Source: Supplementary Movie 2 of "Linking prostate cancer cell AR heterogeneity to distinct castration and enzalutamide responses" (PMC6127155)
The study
The authors compare genetically matched clones of the human prostate cancer line LNCaP, either AR-expressing and RFP-tagged (AR+) or AR-knockout, and track single cells by time-lapse microscopy in medium containing androgen (DHT) or the antiandrogen enzalutamide.

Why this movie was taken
It follows one cell of the AR+ clone AR-30 in medium with 2 µM enzalutamide; a companion movie shows a GFP-labelled AR-knockout cell in the same drug. Grey is transmitted light (phase); red is RFP. The RFP sequence was inserted at the endogenous AR gene with furin cleavage and P2A peptide sequences, so red reports AR expression, not where AR protein sits in the cell. Single panel, JuLI Stage microscope, 20x objective, one image every 2 h. The printed clock runs from 0 to 140 h (its printed total is 214 h). Printed scale bar 125 µm. Many file frames are repeats of the same image.

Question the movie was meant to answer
What does a single AR-expressing cell do over several days in enzalutamide; does it divide, and if so when and how often, or does it remain single or die?

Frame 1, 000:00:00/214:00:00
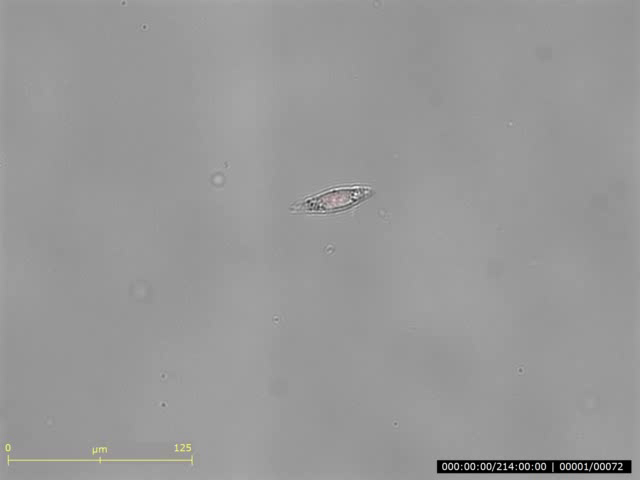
This is a single LNCaP prostate cancer cell whose growth normally depends on the androgen receptor. When DHT binds AR, the receptor enters the nucleus and drives genes for secretion, lipid metabolism and, in this line, progression from G1 into S phase. Enzalutamide competes for the ligand pocket and impairs AR's nuclear entry and DNA binding, but it does not remove the receptor gene. The cell can therefore go on making AR, and RFP with it, while AR signalling is blocked. The experiment asks whether such a cell still completes cell cycles, arrests or dies, with no neighbours in view to confuse its lineage.

At the start the cell is alive-looking, attached and in interphase: it is stretched into a spindle about 55–60 µm long with two tapered ends, the bipolar shape typical of LNCaP, and shows neither mitotic rounding nor blebbing. Refractile granules, probably lipid droplets or other vesicles, crowd the cytoplasm at both ends of the central body, which probably holds the nucleus. Weak RFP there shows that the AR locus is being expressed; because RFP is released from AR, it says nothing about receptor location or activity. One frame cannot distinguish a cycling cell from an arrested one.

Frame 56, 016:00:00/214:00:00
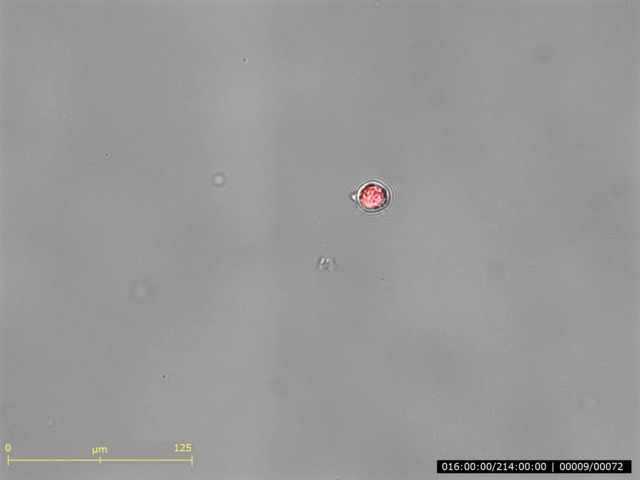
The cell has pulled in both tapered ends and rounded up, but it has not divided. It is still a spindle at 2 h and has collapsed toward one of its former tips into a slightly oval ball about 20 µm across by 4 h. It is round at 6–8 h, briefly draws out two short points at 10 h, and is round again at 12 and 16 h with one small protrusion. Probably its substrate adhesions have weakened while cortical actomyosin tension pulls the body in; because it does not float off but only creeps about 12 µm in the next 12 h, it is likely still tethered.

Normal mitotic rounding usually lasts about an hour or so and ends in cleavage; the AR-knockout cell of the companion movie was round for no more than 4 h before it became two. This long, interrupted rounding with no daughter looks more like loss of spreading, though a stalled mitosis cannot be excluded. The cell is not fragmenting or obviously blebbing, so death is not evident.

RFP looks much brighter from 4 h, its displayed total rising about fivefold within 2 h. Rounding stacks the same protein into a thicker body, and so fast a rise fits that better than new synthesis; added AR-locus expression is possible but unproven. The signal does show that the cell retains RFP in enzalutamide.

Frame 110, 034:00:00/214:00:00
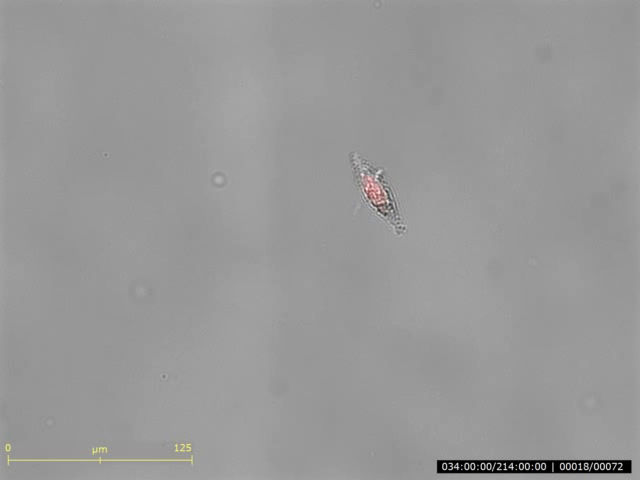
The cell regains its adhesion in repeated attempts and ends spread again as a single cell, so the long rounding was reversible and not the start of death. At 18 h its rim is knobby with blebs or short protrusions. By 20 h it has spread into a spindle about 50 µm long and its body has moved about 32 µm, with a thin tail running back to its old site. By 22 h it is a knobby ball at that site again. Probably the new grip failed and the retained tail adhesion let contractility pull the body back.

From 24 h the cell is pointed, and its body keeps swinging along one line: about 20 µm one way by 26 h, 27 µm back by 30 h and 18 µm forward again by 32 h, the long process switching ends between 30 and 32 h. By 34 h both ends reach out to about 65 µm. Actin-driven protrusion and new integrin adhesions probably now outweigh cortical contraction at both poles.

No cleavage or second cell appears, which favours loss of spreading over a mitosis. Slippage out of a stalled mitosis could also end in one re-spread cell, and the nucleus is not resolved well enough to exclude it.

RFP dims at 20 and 34 h as the cell flattens, so thickness explains part of the brightening. At both times, however, the spread cell still shows about four times the displayed RFP of the 2 h spindle, so reporter has probably also accumulated.

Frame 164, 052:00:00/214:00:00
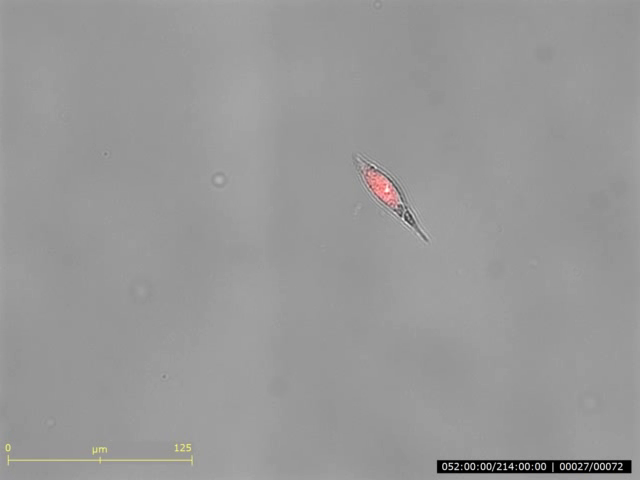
The cell remains a single, attached interphase cell, now more polarised. By 40–42 h it has stretched from about 65 to 85 µm, and dark granules, probably vesicles or lipid droplets, have collected in one arm. From 44 h that arm thins into a narrow process while the body shifts about 8 µm and fills out near the opposite end. At 50 h the process is briefly beaded and the far end knobby, both smoothing again by 52 h, when overall length is about 75–80 µm. Probably microtubules and adhesions support the process while contractility redistributes cytoplasm toward the body.

RFP weakens while the body is slender at 38–42 h, then about doubles in displayed total by 44 h and reaches about three times the 42 h level by 52 h. Body thickening probably contributes to the first step, but the cell has not rounded up as before, so reporter accumulation is also plausible. Either way, this shows no loss of AR-locus expression in enzalutamide, although it does not report AR activity.

No rounding, cleavage or second cell appears. More than two days without division fits G1 delay or arrest, but a slow cycle remains possible.

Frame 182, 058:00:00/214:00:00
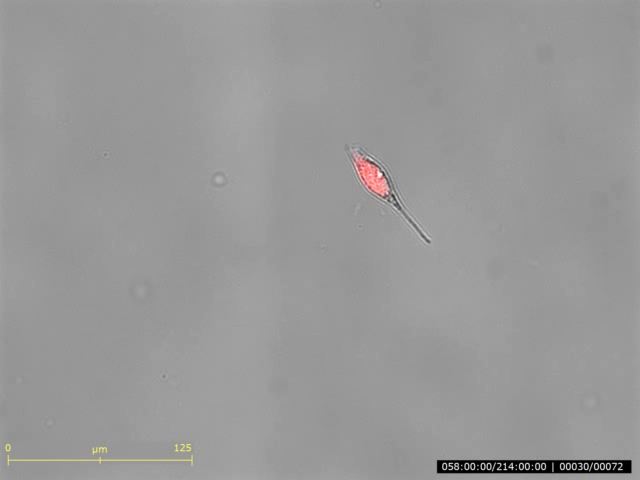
The cell is shifting its body away from one anchored tip and drawing out the process behind it. The tip stays almost in place while the body ends up about 10 µm further from it, so the narrow process grows from roughly 23 to 35 µm and the whole cell from about 77 to 86 µm. This looks like attempted migration with a poorly released tail, though process outgrowth with body displacement would look similar.

The movement is not steady. At 56 h the body has slipped back toward the tip, the process is beaded and small knobs crowd the opposite end, as at 50 h; by 58 h the process is smooth and longest. Probably local adhesion loss and a burst of cortical tension caused brief beading and blebbing, which then resolved. This quick recovery argues against apoptosis.

RFP rises by about a third from 52 to 58 h while the labelled body hardly changes in length or width, so thickening is a poor explanation and reporter accumulation in enzalutamide more likely. The cell shows no mitotic rounding or cleavage and remains single at 58 h.

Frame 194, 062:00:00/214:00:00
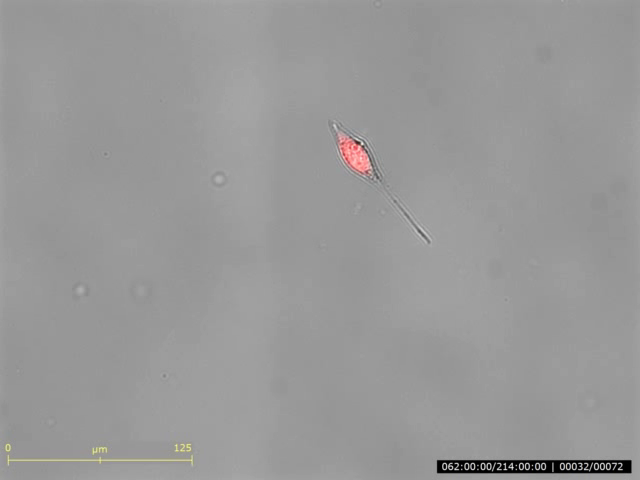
The cell is crawling away from its anchored tip, and the sequence strengthens the migration reading. At 60 h its front has not advanced, but the rear of the body has drawn forward and the body has become plumper, lengthening the process from about 35 to 43 µm. By 62 h the front has pushed out roughly 20 µm into a pointed protrusion and the body has followed. The process is now about 55 µm and the whole cell about 107 µm, its longest so far.

Probably actomyosin contraction pulled the rear of the body forward, then actin-driven protrusion and new front adhesions moved it on, while tail adhesions failed to release. The process is paler next to the body, consistent with thinning as it is stretched.

RFP brightness is little changed, so the reporter persists in enzalutamide. Blocked AR signalling, if complete, has not stopped motility. The plumping at 60 h was not mitotic rounding, and the cell remains undivided.

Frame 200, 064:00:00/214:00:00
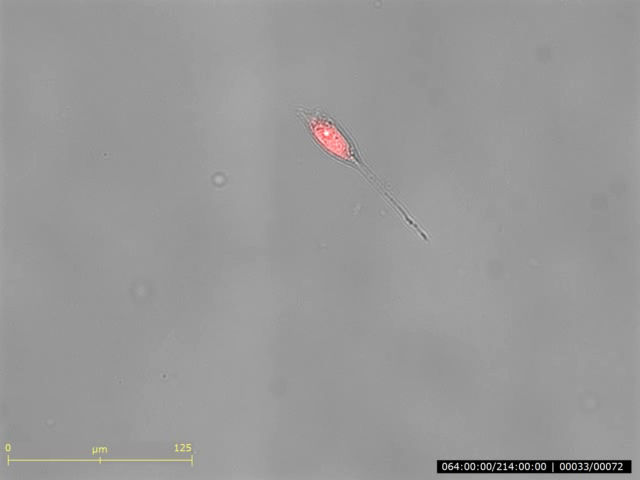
The cell keeps migrating away from its anchored tail, now behind a broader, more active front. The pointed protrusion of 62 h has become a ragged, thin edge with several short projections, probably actin-driven ruffles or small lamellipodia making new adhesions. Front and body have both advanced about 20 µm, as in the previous 2 h, so movement has been sustained rather than a single lurch.

The tail tip has moved only about 3 µm toward the body, so the process has lengthened to roughly 70 µm and the whole cell to about 125 µm. Near the tip the process is now kinked and beaded. Probably tension is deforming the thin tail, or its adhesions are beginning to yield; full release is not visible.

The body is slightly longer and RFP a little paler, but the total signal is unchanged, so the AR-locus reporter persists in enzalutamide. The intact, elongated cell shows no mitotic rounding, cleavage or sign of death, and remains single at 64 h.

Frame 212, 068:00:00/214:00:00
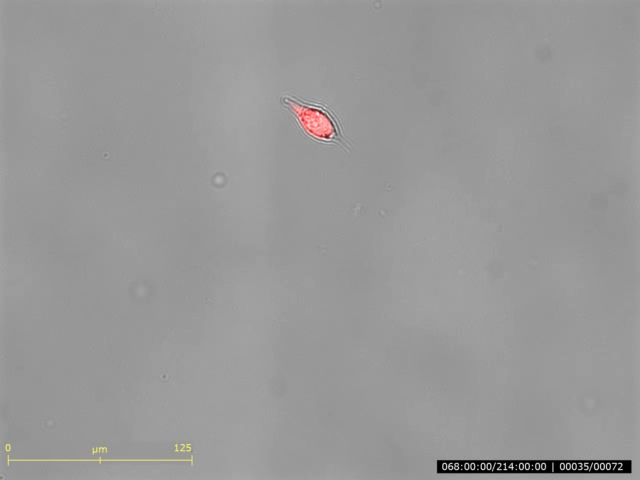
The cell has freed its anchored tail. Between 64 and 66 h the roughly 70 µm process shortens to a stub of about 15 µm, and the whole cell goes from about 125 to 51 µm. Tail adhesions probably gave way under tension, so actomyosin and membrane elasticity pulled the process in. A faint trace stays where the tip had been at 66 h and is barely detectable at 68 h, so the tip may have torn and left some membrane or adhesive material; most of the tail could equally have retracted whole.

The front holds its place at 66 h while the body becomes shorter and plumper, as returning cytoplasm would make it. By 68 h the front narrows into a pointed protrusion with a small knob and advances about 10 µm. The body follows by about 7 µm, so crawling continues, but more slowly than before release.

RFP remains strong and extends into the base of the protrusion, so reporter is retained in enzalutamide. The plumping reversed without full rounding or cleavage; the cell is still single.

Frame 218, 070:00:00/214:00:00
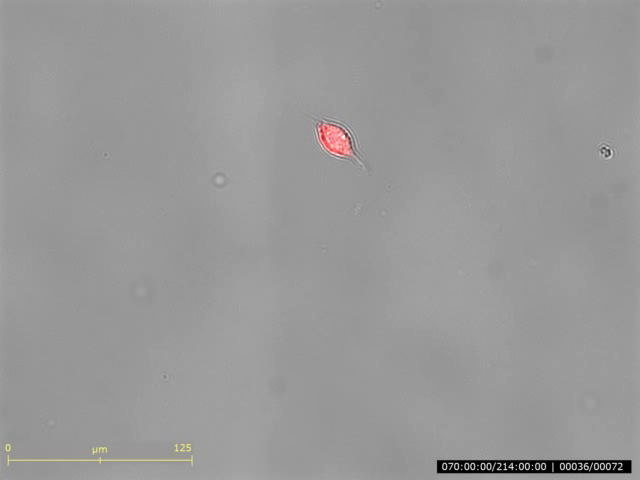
The cell has reversed direction. Over these 2 h its body moves about 17 µm back toward the former tail side, the leading protrusion of 68 h is pulled in by about 26 µm, and the old tail end reaches out about 18 µm into a tapered process. Because the old tail tip itself advanced, elastic recoil toward a fixed tail cannot be the whole explanation. Probably the front adhesions failed and contractility shifted to that end, while actin-driven protrusion took over at the other. A faint thread beyond the retracted end is probably a retraction fibre. Such polarity switching is common in isolated cells with no gradient to steer them.

A granular body about 9 µm across has appeared roughly 180 µm away. It lacks visible RFP, and the cell shows no cleavage, so it is probably drifting debris or a dead cell rather than a daughter.

RFP stays strong in the slightly plumper body. The cell remains single and motile at 70 h in enzalutamide.

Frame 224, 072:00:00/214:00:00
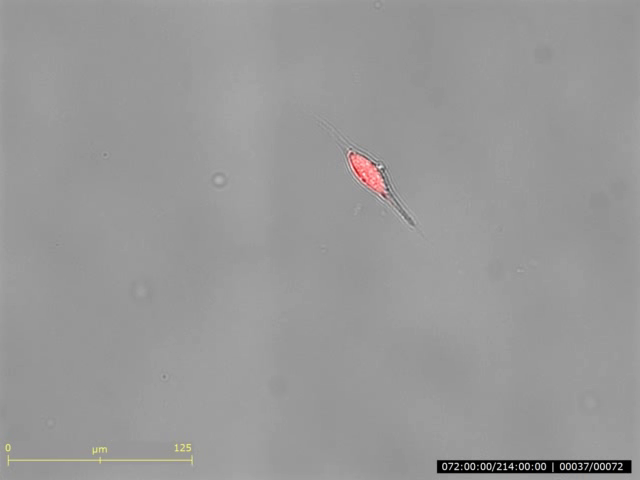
The cell continues in its new direction and speeds up, which supports a polarity switch at 70 h rather than a brief recoil. Its body travels about 32 µm in 2 h, nearly twice the previous step. The leading process has advanced roughly 50 µm and is now a straight, granular arm about 26 µm long, with a faint thread beyond its tip. Probably actin protrusion and new adhesions extend this arm, microtubules support it, and actomyosin draws the body after it.

Behind the body, a pale trail about 35 µm long runs back to where the thin thread ended at 70 h. The rear is therefore probably still tethered there and being stretched, as in the earlier migration. A small refractile knob on the body's flank could be a bleb, a ruffle or attached debris.

The distant granular body has vanished, supporting drifting material rather than a daughter. RFP stays strong in the slimmer body, and the cell remains undivided at 72 h in enzalutamide.

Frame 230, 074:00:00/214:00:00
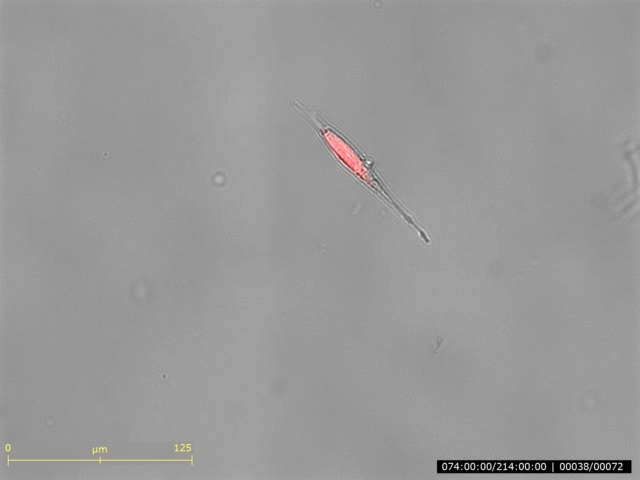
The cell has swung back again, its body moving about 19 µm toward the side it had been leaving, so the previous direction held for only about 4 h. The granular arm is not dragged along: its tip advances about 14 µm, following the faint thread seen earlier, and the arm doubles from about 26 to 53 µm. The pale extension at the opposite end also reaches about 13 µm further out and carries a small side projection. It is therefore probably an active thin protrusion, at least now, rather than only a stretched tether.

The cell appears caught in a tug-of-war, with actin protrusion and adhesion at both ends and contractility pulling the body toward the side with stronger grip. The arm's swollen tip and beading probably reflect cytoplasm unevenly spread under tension.

The flank knob has persisted for 2 h, longer than a typical bleb, and moved with the cell, favouring attached debris. RFP stays strong in the slimmer body, and the cell is undivided at 74 h.

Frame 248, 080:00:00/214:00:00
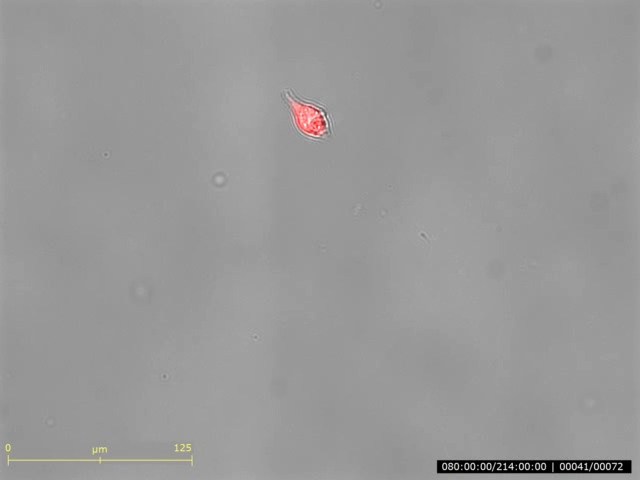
The cell's tug-of-war ends with one side losing its grip. Until 78 h both ends hold nearly still, keeping the cell about 130 µm long. The granular arm's tip swells at 76 h and slims again, while the opposite protrusion thickens and gains a knobby end. Cytoplasm was probably redistributing under tension as that protrusion matured.

By 80 h the arm has gone, the cell is about 44 µm long, its body has shifted about 35 µm and the surviving protrusion has advanced roughly 10 µm. Probably arm adhesions failed, and recoil and actomyosin contraction pulled the cytoplasm in. A dark fragment about 6 µm long lies where the tip was anchored, so the tip probably tore off while most of the arm retracted.

Returning cytoplasm makes the body plumper, which probably explains much of the brighter, patchier RFP; increased AR-locus expression is unproven. The flank knob is no longer distinct, perhaps shed or merged into the granular rear. The cell remains tapered and undivided, so mitosis is not evident.

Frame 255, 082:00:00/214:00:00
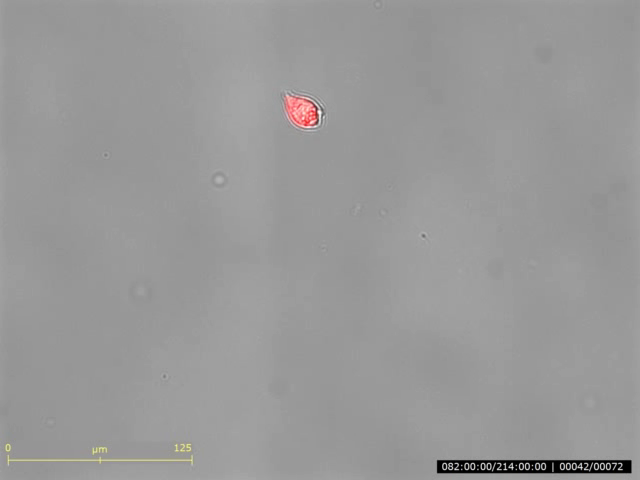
The cell is bringing its body up to the surviving protrusion, completing the move that began when the opposite arm gave way. The protrusion's tip stays almost in place while the body advances about 8 µm and the rear about 10 µm, so the narrow neck of 80 h fills with cytoplasm and the cell shortens from about 44 to 36 µm. Probably the front adhesions hold and rear actomyosin contraction pushes or pulls the contents forward; the front itself makes no new ground. A small refractile knob at the granular rear may be a bleb, a tether remnant or the earlier flank knob.

The fragment left at the old arm tip has drawn up from a streak into a compact dot about 3 µm across, as membrane under tension would, which supports a torn-off tip.

RFP stays strong and now reaches nearly to the front tip as cytoplasm fills it. The cell is plump but still pointed, so mitotic rounding is not evident, and it remains undivided at 82 h.

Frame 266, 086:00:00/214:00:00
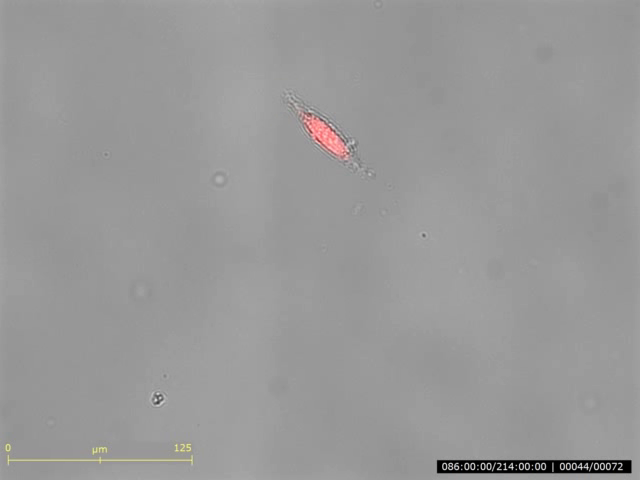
The cell rounds up completely and then spreads again within 4 h, without dividing. At 84 h it is a smooth ball about 20 µm across, lying against the spot its front tip held at 82 h; by 86 h it is a bipolar spindle about 83 µm long. The shortening at 82 h now looks more like the start of rounding than body transport. The near end returns to almost the same spot, so some grip there probably survived, while protrusion and new adhesions toward the former rear carry the body about 29 µm that way.

This brief rounding is compatible in timing with mitosis, but no cleavage or second cell follows. Temporary adhesion loss is likelier; slippage or failed cytokinesis is not excluded, since nuclei are unresolved.

RFP pales as the cell flattens, again fitting a thickness effect, while the reporter is retained. The persistent side knob favours attached debris. The small granular, RFP-negative body now about 210 µm away is probably drifting material like that at 70 h, not a daughter.

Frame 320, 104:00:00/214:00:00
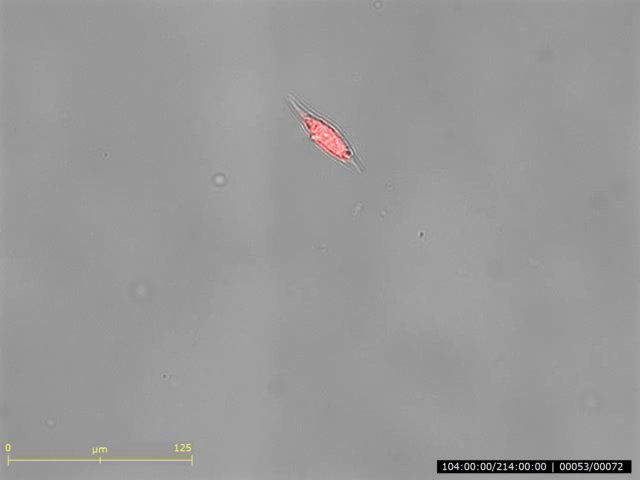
The cell has stopped travelling and settled into a stable bipolar spindle: over 18 h its body centre shifts by only about 2 µm, after moving tens of micrometres within single 2 h steps earlier. At 86–88 h both ends are knobby and granular, but by 92 h they are smooth, thin tapers. Length falls from about 83 to 61 µm by 98 h, then recovers to about 70 µm. Probably the freshly re-spread ends have matured, with adhesions at both poles balancing contractility so that neither side wins.

The flank knob is gone by 92 h, and a similar one appears on the opposite flank at 94 h, fading by 104 h. This weakens the attached-debris reading; recurring blebs are as plausible. The distant granular body is gone by 88 h, as expected for drifting material.

RFP stays strong in the body, so reporter is retained in enzalutamide. No second cell appears. LNCaP commonly doubles in about 1.5–2.5 days, so remaining single at 104 h favours arrest or a greatly prolonged cycle, without evident death.

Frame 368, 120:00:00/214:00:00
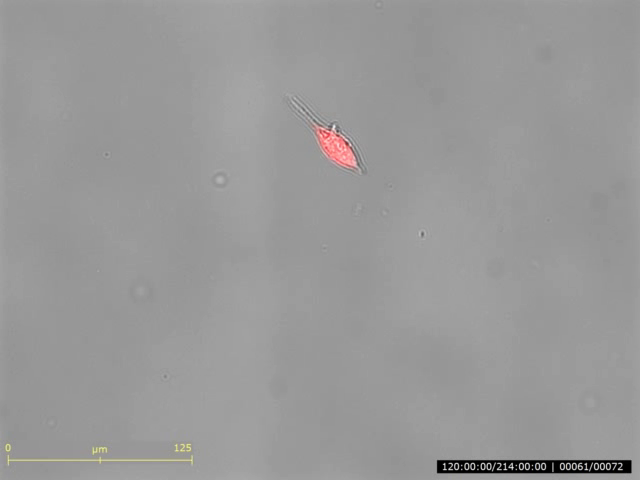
The cell is sliding its body toward one pole while both adhesive ends hold fast, so the balanced spindle of 104 h is becoming lopsided. Both tips stay within about 2 µm and overall length remains near 70–75 µm. The body centre nevertheless moves about 10 µm, mostly after 108 h. Behind it, the process lengthens from about 15 to 27 µm, while the opposite taper nearly fills with cytoplasm. Probably actomyosin tension and microtubule-based forces reposition the contents between fixed adhesions. This could precede migration, but no front has advanced.

A small refractile knob appears on the shoulder at 114 h. By 116 h the shoulder knob is larger and a second sits on the process; only the shoulder knob remains clear at 120 h. Local blebs or short protrusions are likely, though attached debris is possible; the smooth, intact body does not suggest apoptosis.

RFP stays strong, so reporter is retained in enzalutamide. Neither mitotic rounding nor a second cell appears, and five days without division strengthens the case for arrest.

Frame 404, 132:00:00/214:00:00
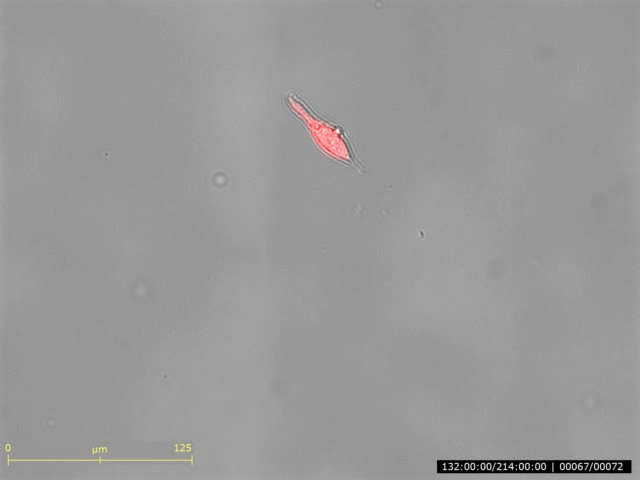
The cell is reversing the cytoplasmic shift seen at 120 h: its contents now flow back into the long process, so that earlier slide did not lead to migration. The outline barely changes until 128 h, but the process already shows a trace of RFP at 126 h, more at 128 h and along most of its length by 130 h. By 132 h it is thicker, the body has moved about 7 µm toward it, and the opposite end has drawn out into a pale thread about 10 µm long. Both outer tips hold nearly still, so contractility is probably moving cytoplasm between fixed adhesions. RFP in the process probably reflects this filling rather than new AR expression.

The shoulder knob lasts all 12 h and stays nearly in place as the body slides past it, which makes a simple bleb unlikely and attached material more plausible. The large RFP-negative mass seen only at 124 h is probably drifting debris.

The cell keeps its reporter in enzalutamide and remains single at 132 h, with no rounding, cleavage or sign of death, consistent with prolonged arrest.

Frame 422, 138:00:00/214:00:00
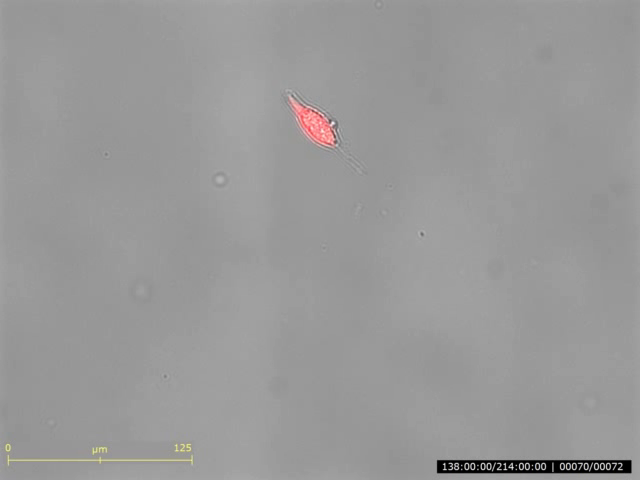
The cell keeps moving its contents toward the pole it had left stretched at 120 h, extending the reversal seen at 132 h. The body centre shifts about 13 µm in 6 h, in two steps around a near pause between 134 and 136 h. As the body fills the base of the front process, the pale thread behind it lengthens from about 11 to 25 µm while its far tip stays put. Probably adhesion at that tip persists as actomyosin tension pulls cytoplasm forward. The front tip gains only about 3 µm, at the end, so this is still mainly redistribution rather than travel.

RFP is strong in the body but not visible in the thread, probably because the thread is too thin. The shoulder knob stays still until 136 h, then moves about 5 µm with the cell, suggesting material held on the cell surface rather than fixed to the substrate.

The cell shows no rounding, cleavage or evident death, and remains single at 138 h in enzalutamide.

